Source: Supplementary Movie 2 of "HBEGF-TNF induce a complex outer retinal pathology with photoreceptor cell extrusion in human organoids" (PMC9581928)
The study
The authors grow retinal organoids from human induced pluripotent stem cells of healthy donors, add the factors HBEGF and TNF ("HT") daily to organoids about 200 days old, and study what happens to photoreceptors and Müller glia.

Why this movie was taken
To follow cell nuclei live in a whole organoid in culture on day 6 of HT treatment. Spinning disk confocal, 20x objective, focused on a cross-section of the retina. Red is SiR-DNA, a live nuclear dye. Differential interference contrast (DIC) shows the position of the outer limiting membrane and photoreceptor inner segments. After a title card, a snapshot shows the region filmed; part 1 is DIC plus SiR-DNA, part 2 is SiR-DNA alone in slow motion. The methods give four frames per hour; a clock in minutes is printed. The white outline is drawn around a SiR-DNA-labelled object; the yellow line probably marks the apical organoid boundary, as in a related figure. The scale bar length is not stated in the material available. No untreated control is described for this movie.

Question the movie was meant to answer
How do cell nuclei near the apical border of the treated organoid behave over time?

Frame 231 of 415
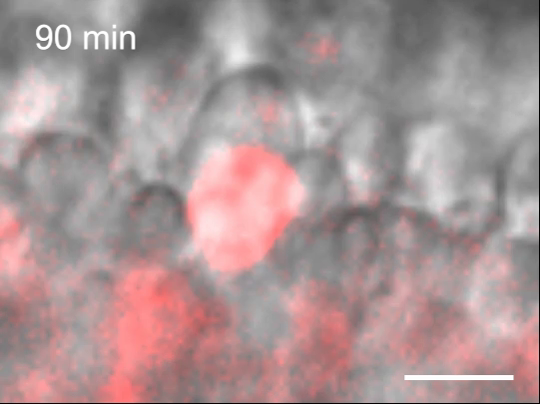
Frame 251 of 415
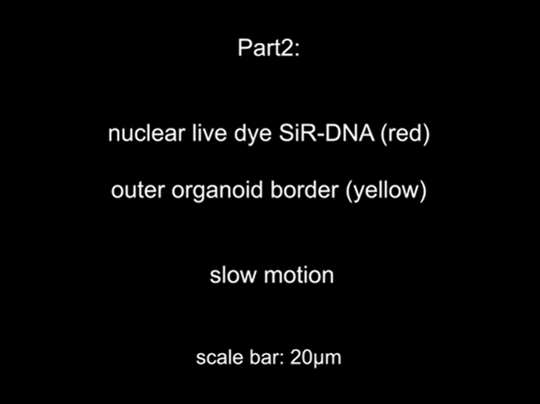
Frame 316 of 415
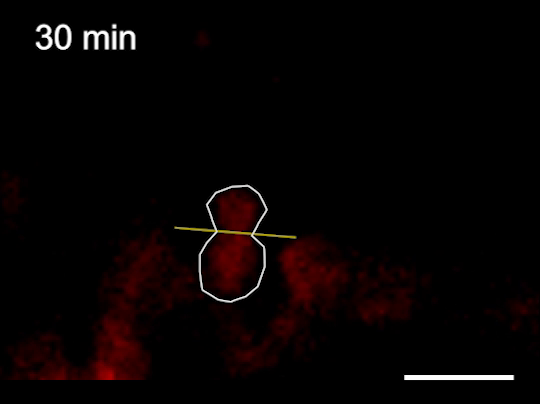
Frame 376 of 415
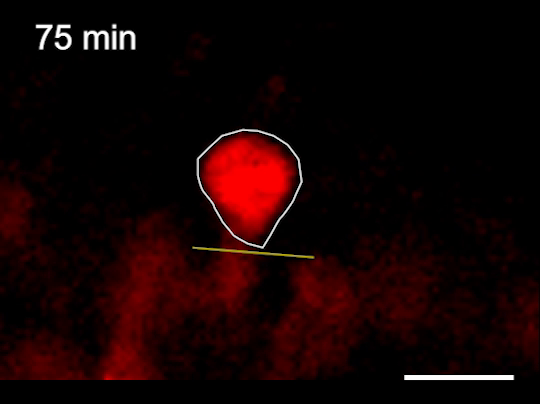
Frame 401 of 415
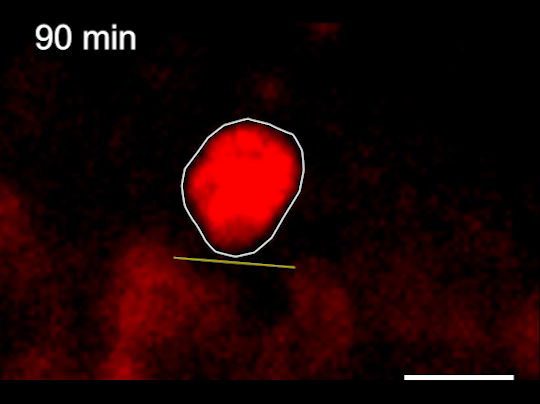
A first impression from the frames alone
The crossing nucleus brightens before the field does, and only once it is through the constriction. SiR-DNA in the nucleus dims at 15-30 min while it is narrow, then rises from 45 min to near display saturation at 90 min. The neighbouring column also dims by 30-60 min but recovers only at 75-90 min. At 60 min the nucleus already exceeds its starting brightness while that column is still dim. A field-wide focus shift or general dye uptake alone does not fit this order. A local cause is possible: greater dye access beyond the junctional belt, altered efflux, membrane leak, or nuclear-envelope rupture, which is known in other cells squeezed through tight openings. These causes are hypotheses, and a local change in focus remains possible.

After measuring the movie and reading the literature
Nuclei leaving a retinal organoid stain brighter
In two filmed cases, a photoreceptor nucleus being squeezed out of a lab-grown human retina ended with a much brighter DNA-dye signal than nearby nuclei still inside; the cause is untested, and easier access to dye in the medium is the simplest explanation.

First, what cannot be settled: the cause. Raw z-stacks, a histone reporter, a dye-equilibrated control, an efflux blocker and an impermeant dye are all needed, and none is available.

What is seen is narrow but solid. In 2 of 2 crossing nuclei, one in each of two published time-lapse movies, SiR-DNA signal ends well above every inside spot I followed (5 of 5 and 3 of 3). In Movie 2 the mean inside the outline goes 58, 53, 44, 56, 112, 173, 190, the last two clipped. In Movie 3 it goes from 31 to at least 210. These are two chosen examples from treated organoids, with no untreated time-lapse.

The finer timing claims fail or do not repeat. The early dip is shared by the left column and absent in Movie 3. The target leads that column, but three other inside spots rise before it. Brightening does not wait for passage: in Movie 3 the lobe below the border rises 31 to 88, although in Movie 2 it stays flat. Changing DIC texture shows movement of tissue or focus, and black clipping makes fold changes of dim areas unsafe.

The simplest explanation, at about 50%, is better access to dye. Dye had been present for two hours at the start, and fields are still gaining. A large object already lying apically in Movie 3 gains 9 to 116, more than the inside neighbour's 74 to 149. In spheroids, a related dye stains outer cells far more strongly because delivery limits uptake.

Several measurements go against it. The apical object stays much dimmer than the new arrival. In treated Movie 4, 25 of 76 outside blobs exceed the brightest near-border inside blob (control 1 of 82), but 30 of 76 are no brighter than the inside median, and 19 of 215 deeper blobs are equally bright. Tissue dimming is real but too gradual to give the whole rise. So a focus change (about 20%) and a change in the cell's own dye handling (about 22%) stay open. Efflux and calcium-driven uptake are documented for such dyes elsewhere. Envelope rupture has no support here.

The paper shows the rise in Fig. 3c and calls ectopic nuclei 'brightly' labelled in a movie legend, without analysis that I found. What remains new is small: the rise followed in time in two single nuclei. The practical lesson is that SiR-DNA brightness should not be used alone to compare nuclei inside and outside this tissue.

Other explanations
1. Focus or section change (about 20%). FOR: DIC shifts; target area grows 3.4-fold in Movie 2; inside spots rise and fall in opposite directions; apical/basal lobe brightness differs (1.5 at 45 min in Movie 2; 1.3-2.3 at 15-60 min in Movie 3). AGAINST: in Movie 3 outline area grows only 1.13-fold overall and area above threshold is flat after 45 min while the mean goes 117 to at least 210.

2. Cell-autonomous change in dye uptake, efflux or membrane, including early death (about 22%). FOR: pre-crossing rise in Movie 3; outside position not sufficient; Ca/KCa3.1 can drive Hoechst 33258 uptake in viable cells; SiR-Hoechst is subject to verapamil-sensitive variation. AGAINST: not tested here; Movie 2's lower lobe does not brighten at 30-45 min (44, 42). For death in particular: about 1.5% of extruded cones and rods were TUNEL positive.

3. A different nucleus coming into view (about 5%). FOR: 15-min steps; red persists below the border at 75 min in Movie 2 (63). AGAINST: continuous hourglass outline in both movies, although the outlines are the authors'.

4. Nuclear-envelope rupture (below 3%). AGAINST: SiR-DNA already reaches DNA in intact nuclei (established); in zebrafish neural crest, strong deformation caused slight reporter leakage without rupture. No reporter here, so untested.

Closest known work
Nearest: PMC1977212 (opened), Hoechst 33342 in live spheroids: external cells much brighter than internal, set mainly by stain delivery. Same principle; differs in dye and in having no cell that moves out. What is left as new is only that the rise is seen in time in two single nuclei crossing a border, and that part of it starts before crossing in one.
PMC9581928 (source, opened): displays it, no analysis found.
PMC4600740 (opened): SiR-Hoechst variation evened out by verapamil; no extrusion.
PMC7948979 (opened): Ca/KCa3.1-driven Hoechst 33258 uptake in cervical cancer cells, largely absent in normal ones; possible mechanism only.
PMC12571905 (opened): cells depolarise before extrusion; no nuclear-dye uptake result in passages read.
PMC13661264 (opened): confined neural crest nuclei, reporter leakage without rupture; no matching dye rise in passages read.
PMC3599614 (opened): dying neurons condense while PI-negative; here the nucleus is large.
PMC5896979, PMC10597801 (search openings only).

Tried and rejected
Part 1 as a separate intensity scale: rejected. Dimming by squeezing: rejected, column dims too and Movie 3 lacks it. Crossing as a strict switch: rejected by 1 of 2 nuclei. General field rise as the whole cause: not enough, Movie 3 neighbour about 2-fold against at least 6.8-fold in outline mean, though black clipping inflates folds. Swelling as common cause: outline area doubles in Movie 2, 1.13-fold in Movie 3. My earlier trace of the apical object in Movie 3 (56-60 at 0-45 min) followed a small bright fragment and was replaced. My earlier wording that tissue optics could be a main cause was reduced. Searches for extrusion-linked dye uptake found no direct precedent.

